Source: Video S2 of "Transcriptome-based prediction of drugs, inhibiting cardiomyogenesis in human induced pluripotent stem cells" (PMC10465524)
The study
The authors differentiate human induced pluripotent stem cells (hiPSCs) towards cardiomyocytes as a monolayer, by activating Wnt signalling with CHIR and later inhibiting it with IWP2. They add test compounds during the first 24 h and ask how these affect gene expression and the resulting cells.

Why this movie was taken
It belongs to the live imaging of day-14 cultures from a reporter line (IMR90 hiPSCs, CRISPR-edited). Green is alpha-actinin 2 (ACTN2) tagged with copGFP, which is enriched in sarcomeres, the contractile units of cardiomyocytes. These cells received buspirone, chosen as the representative non-teratogen, at its peak human plasma concentration (0.0244 µM). Video S1 is the untreated control. Single panel, live fluorescence on an EVOS imaging system; 338 frames, frame interval not stated. Scale bar 100 µm.

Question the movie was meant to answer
After early buspirone exposure, what do the ACTN2-labelled structures look like at day 14, and do the cells show contractile movement, and if so with what pattern?

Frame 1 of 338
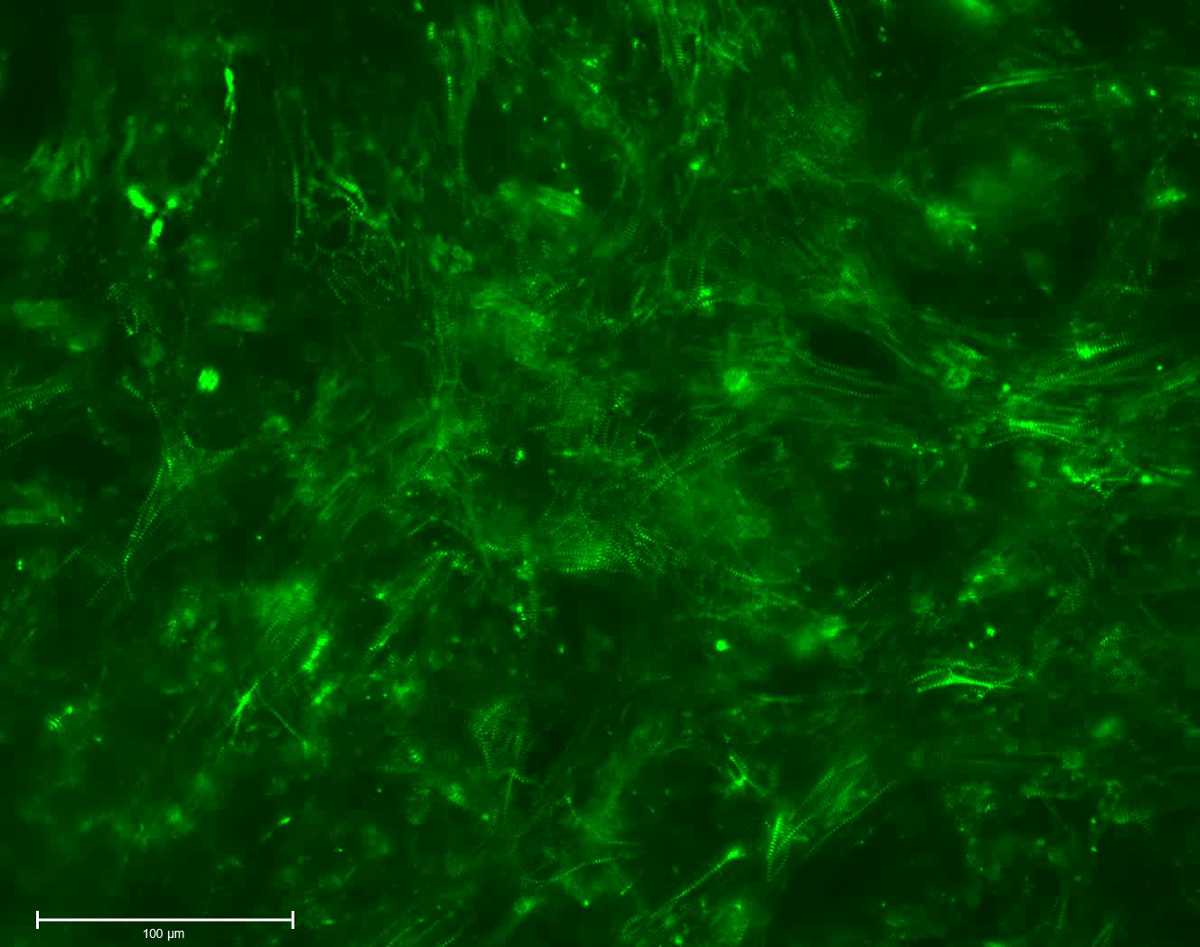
These hiPSC-derived cardiomyocytes have built sarcomeres by day 14, so exposure to buspirone during the first 24 h, when CHIR-driven Wnt signalling pushes cells toward mesoderm, did not block cardiac differentiation here. ACTN2 crosslinks actin filaments at the Z-discs that bound each sarcomere, and the tagged protein accordingly appears as rows of regular dots and short bars strung along thin myofibrils, about 1.4–1.6 µm apart in the clearest ladders. That is short for a cardiac sarcomere, which could reflect immaturity or cells caught while contracted.

In a working cardiomyocyte, an action potential raises cytosolic calcium, troponin exposes actin to myosin, and the Z-discs are drawn together; gap junctions can spread that excitation between neighbours. The movie therefore tests whether these fibrils shorten and relax, and whether cells do so together.

The myofibrils are still immature in arrangement: some cells pack them into parallel, nearly aligned bundles, while others hold sparse, crossing or curved strands, and orientation varies from cell to cell. This is typical of young hiPSC cardiomyocytes on unpatterned substrates and need not reflect the drug. Dim regions may hold ACTN2-negative cells or cardiomyocytes outside the focal plane, and the brightest compact bodies are probably rounded cells or protein aggregates. One frame cannot show whether the cells are beating.

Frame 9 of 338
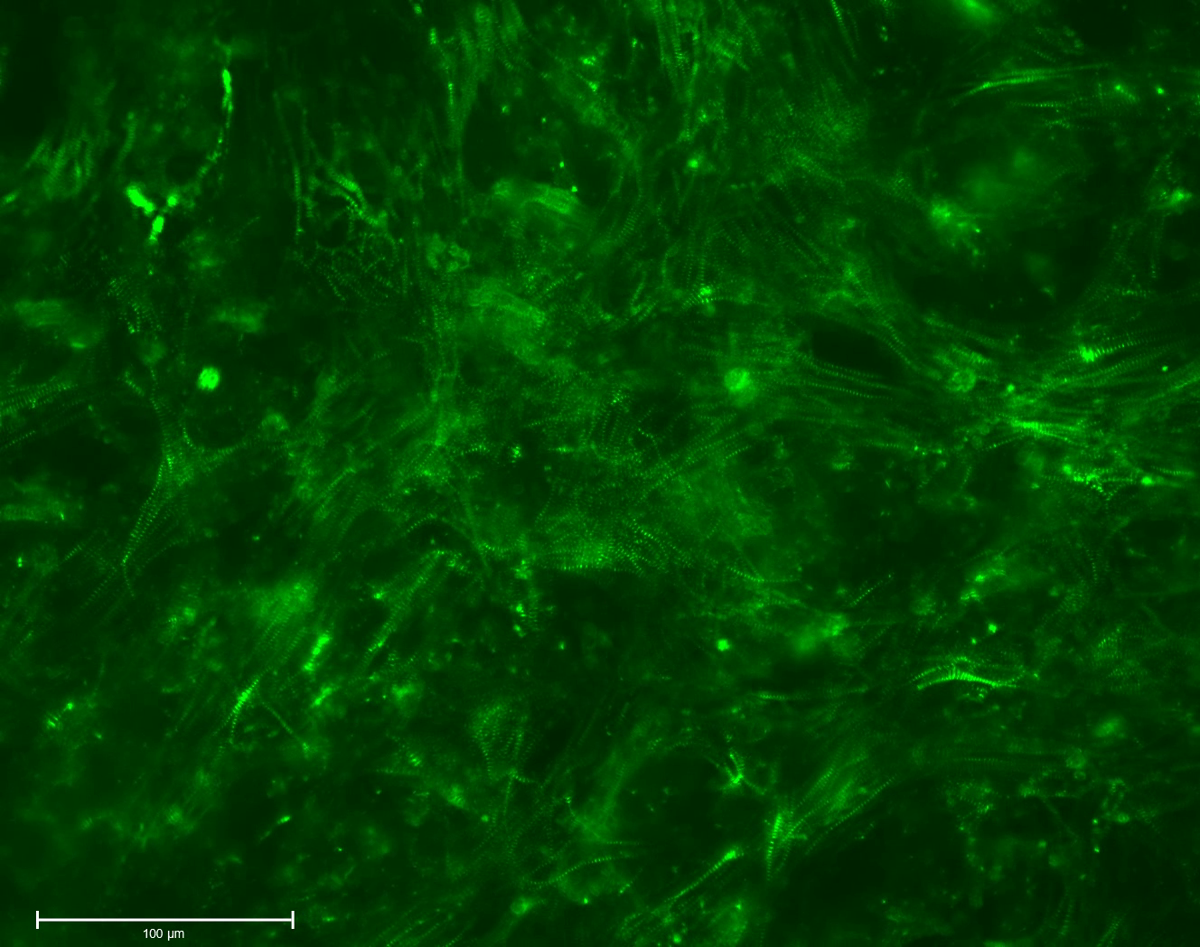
The cardiomyocyte layer is relaxing from a contraction already under way when the movie opens. Structures across the field slide by about 1 µm, and up to 2.6 µm in the dense bundles near one edge; those on opposite sides move apart, while the rounded cell near the centre ends close to where it began. Opposed displacement argues against stage drift and shows cells pulling on, then releasing, their neighbours through shared adhesions.

The sarcomeres themselves re-lengthen: in one well-aligned ladder of the central fibrils, Z-disc spacing goes from about 1.45 to 1.5 µm and is still rising, and in the isolated forked cell from about 1.5 to 1.7 µm or more. That makes relaxation much more likely than active pull by cells outside the field. The probable cause is calcium returning to the sarcoplasmic reticulum, so that myosin lets go and titin and stretched attachments restore length.

The arch of the forked cell changes shape as the load on its arms falls, and the same ACTN2 bands can be followed throughout, so this is movement rather than new Z-disc assembly. A following contraction is needed to establish rhythm.

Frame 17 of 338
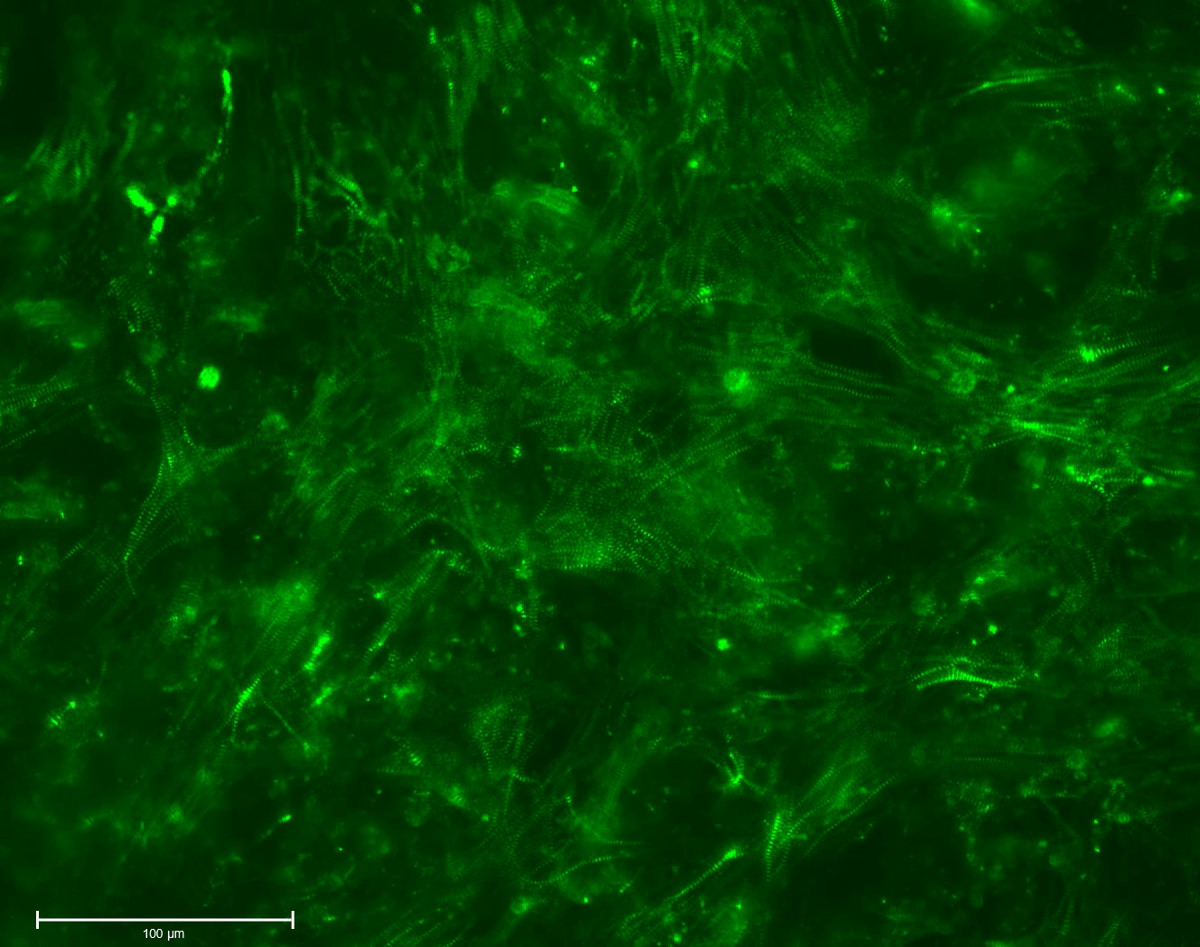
The cardiomyocyte layer settles into diastole. The last of the recoil fades, with typical structures moving only about 0.15 µm, and there is no return stroke. Z-disc spacing levels off at its longest sustained values, about 1.57 µm in the central ladder and 1.68 µm in a shaft of the isolated forked cell, against about 1.45 and 1.5 µm at the start of the movie. Long sarcomeres and stillness together identify relaxation; sustained pull from cells outside the field would not easily lengthen fibrils of such different orientation.

In this state cytosolic calcium is expected to be low, with troponin–tropomyosin keeping most myosin off actin, so that titin and the surrounding attachments set sarcomere length. The forked cell approaches its resting spacing from above: its sarcomeres come back from a slightly stretched state, probably because neighbours were still recoiling after it had let go.

With no frame interval given, the pause cannot be converted to a beating rate; the next contraction, if it comes, will show whether this is rhythmic.

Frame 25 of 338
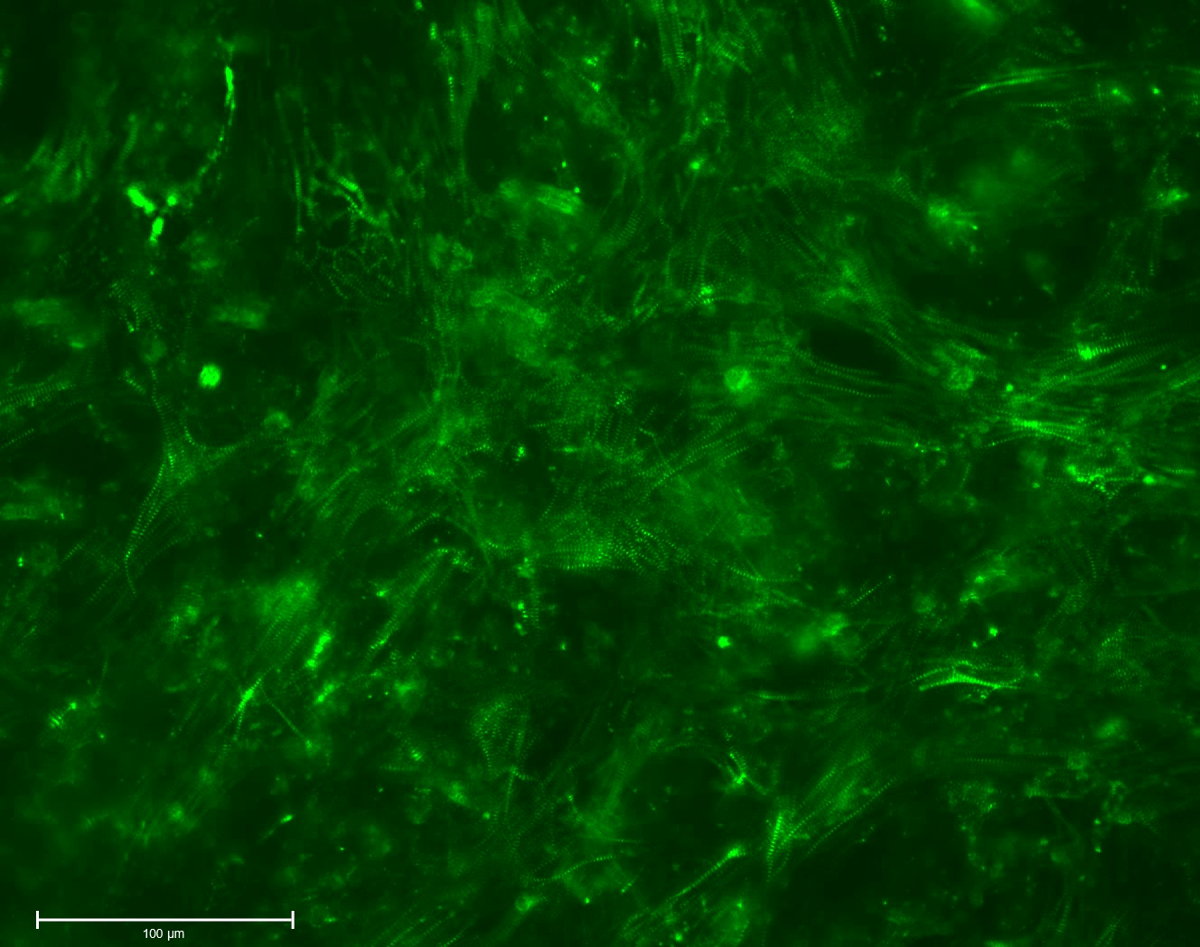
The cardiomyocyte layer rests until frame 21 and then contracts abruptly. Within one or two frames nearly every structure in the field has moved, so excitation reaches this whole area almost together at this sampling, probably by fast conduction through gap junctions.

The first movement is a shared one. At frames 22–23 much of the layer is carried about 0.7 µm in the same direction, including the rounded central cell, as if stronger cells outside the field pull the sheet before local force has built up. By frames 24–25 that pattern breaks up: the central fibrils and the dense bundles on the far side start to close on each other, and the rounded cell begins to slide back. Movement that differs from place to place, after a shared start, fits cells pulling against one another better than stage drift.

Sarcomeres shorten as this happens: spacing starts to fall from about 1.57 µm in the central ladder and from 1.68 µm in the forked cell. This is the expected result of a calcium rise that frees actin for myosin. The slight blurring at onset is mostly gone by the last frame, so Z-discs are moving, not coming apart.

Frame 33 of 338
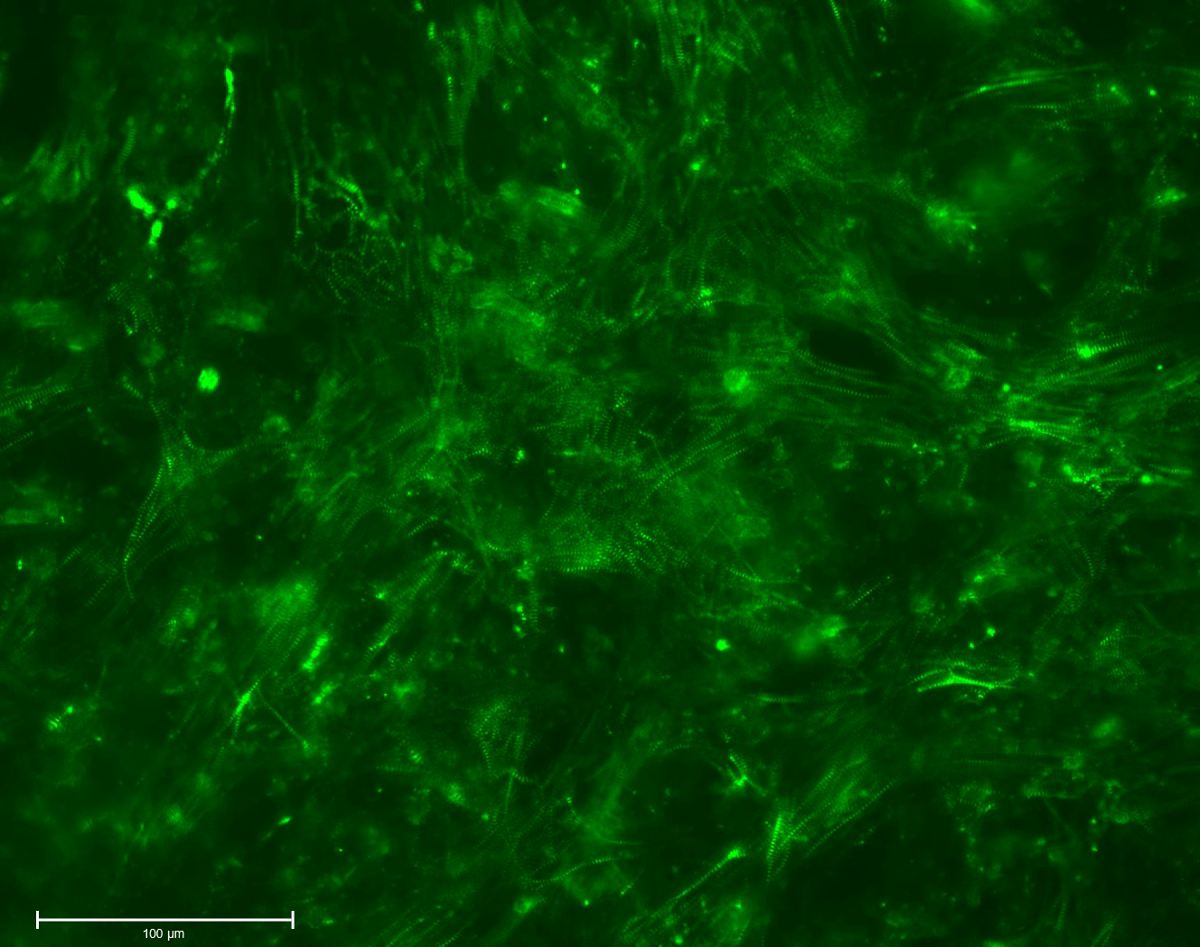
The cardiomyocyte layer goes on contracting and reaches the peak of its beat at about frame 33. Typical displacement from the resting position grows from about 0.75 to 1 µm, and to about 2 µm or more in the central fibrils and the dense bundles opposite, which now clearly converge. The rounded central cell returns almost to its resting position although it was carried about 1 µm at onset, so it probably sits where opposing pulls nearly cancel.

Sarcomeres are at their shortest. The central ladder has gone from about 1.57 to 1.45 µm and the forked cell from 1.68 to 1.51 µm, a shortening of 8–10%; another reporter line gave an average of 6.9% at day 12 and 9.3% by day 20 (PMC6485312). Not every fibril shortens: some ladders keep their spacing within 1%, so their cells are probably held or stretched by stronger neighbours.

The fibril bundles below the forked cell slide back about 1 µm from where the initial pull had carried them. This is not whole-layer relaxation; it happens while sarcomeres elsewhere are still shortening, so these cells are probably being drawn the other way.

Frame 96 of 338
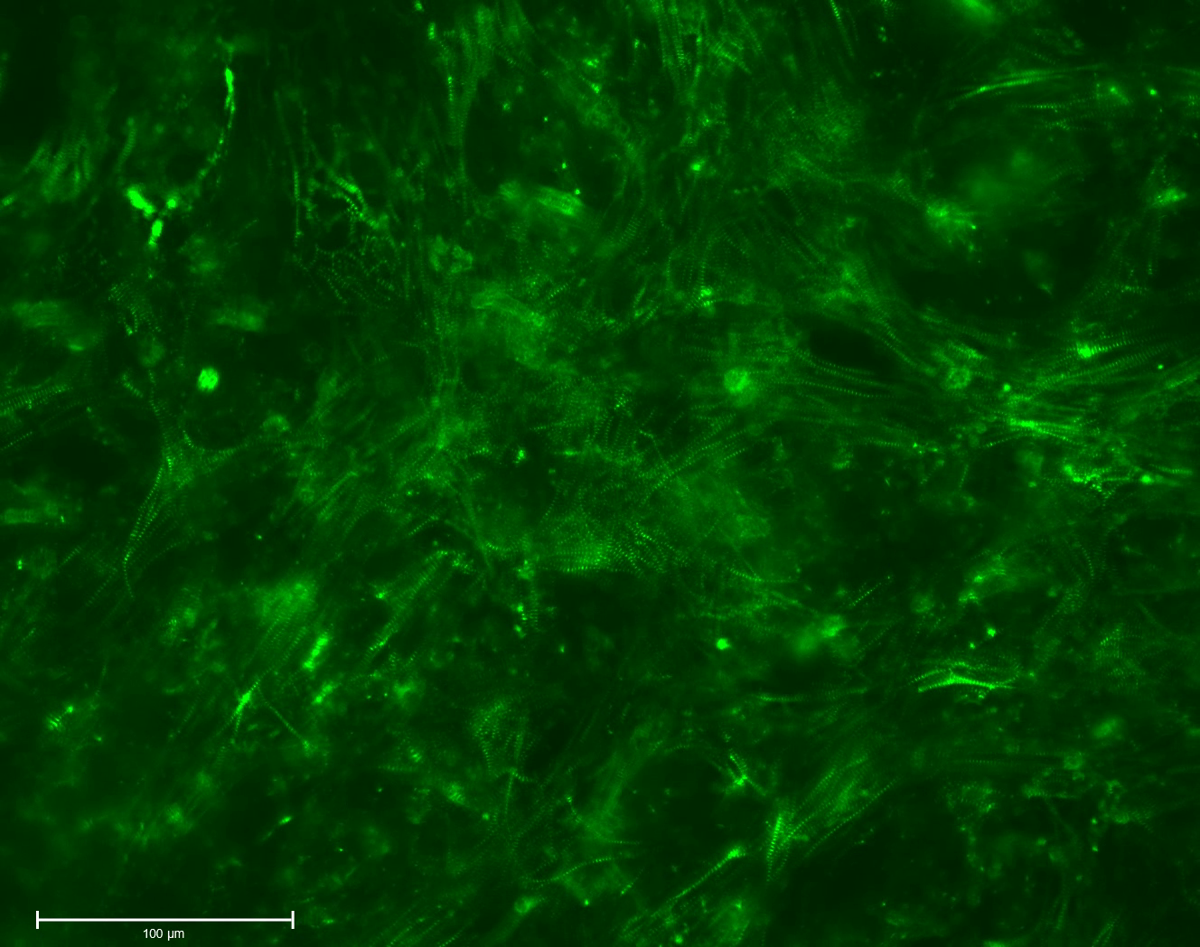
The cardiomyocyte layer completes two more relaxations and two more contractions, and ends contracted again. It lets go around frame 39, contracts at 55, lets go around 72 and contracts at 86–87, so the forked cell, lacy meshwork and dense bundles match their frame 33 positions because frame 96 catches the same phase of a later beat. Their unchanged ACTN2 banding gives no sign of sarcomere loss.

In each relaxation the small ACTN2-bright body in the central fibrils slides about 2 µm away from the rounded central cell, rests there, and is drawn back at the next contraction. Release is less uniform than onset: the forked cell lets go first, while structures near the opposite edges are still moving several frames later, so parts of the sheet are briefly stretched by others.

Sarcomere spacing follows the cycle, with the central ladder about 1.57 µm at rest and 1.46 µm at frame 96, so cells within this field contract actively. Other hiPSC cardiomyocytes often fire spontaneously because inward-rectifier current is low (PMC10751953), probably the driver here too. Nothing in this movie alone attributes beat strength to buspirone.

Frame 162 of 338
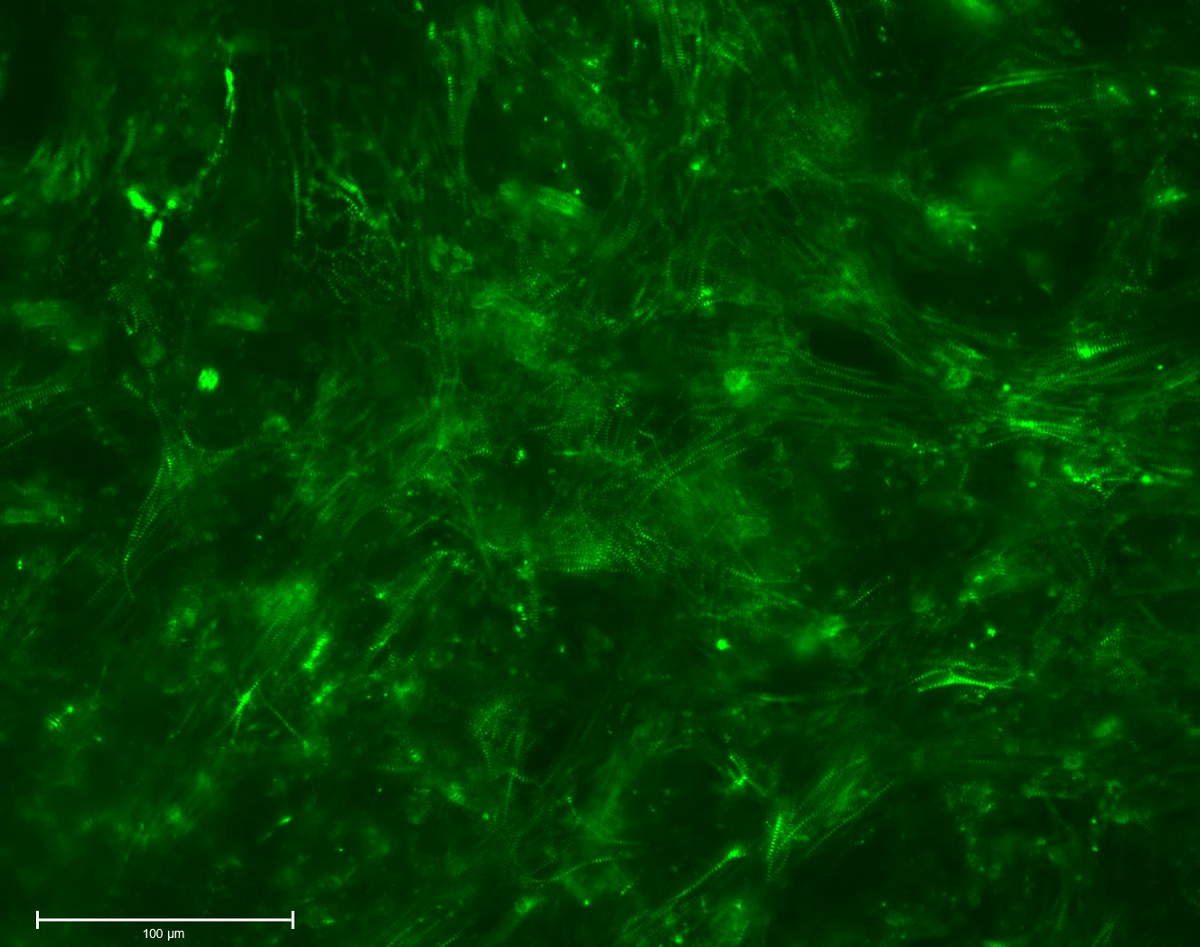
The cardiomyocyte layer keeps beating without remodelling. It relaxes around frame 103, contracts at 119, relaxes around 136 and contracts at 152, and the forked cell, lacy meshwork and dense bundles end in the contracted positions they held at frame 96. Their ACTN2 banding remains, so these Z-discs withstand repeated load with no visible loss or new assembly.

The beats are now even enough to call a rhythm: onsets fall 32–33 frames apart, which suggests one stable pacemaker source, probably spontaneous calcium and membrane cycling in this or a connected group of cells.

The small ACTN2-bright body in the central fibrils again slides about 2 µm away from the rounded central cell in relaxation and is drawn back in contraction. The displaced plateau is therefore diastole. Some sarcomeres near it shorten with each beat, the best ladder reaching about 1.44 µm at frame 162, so this patch is not only towed by its neighbours. Return to the same positions fits elastic titin and adhesions that restore length each time.

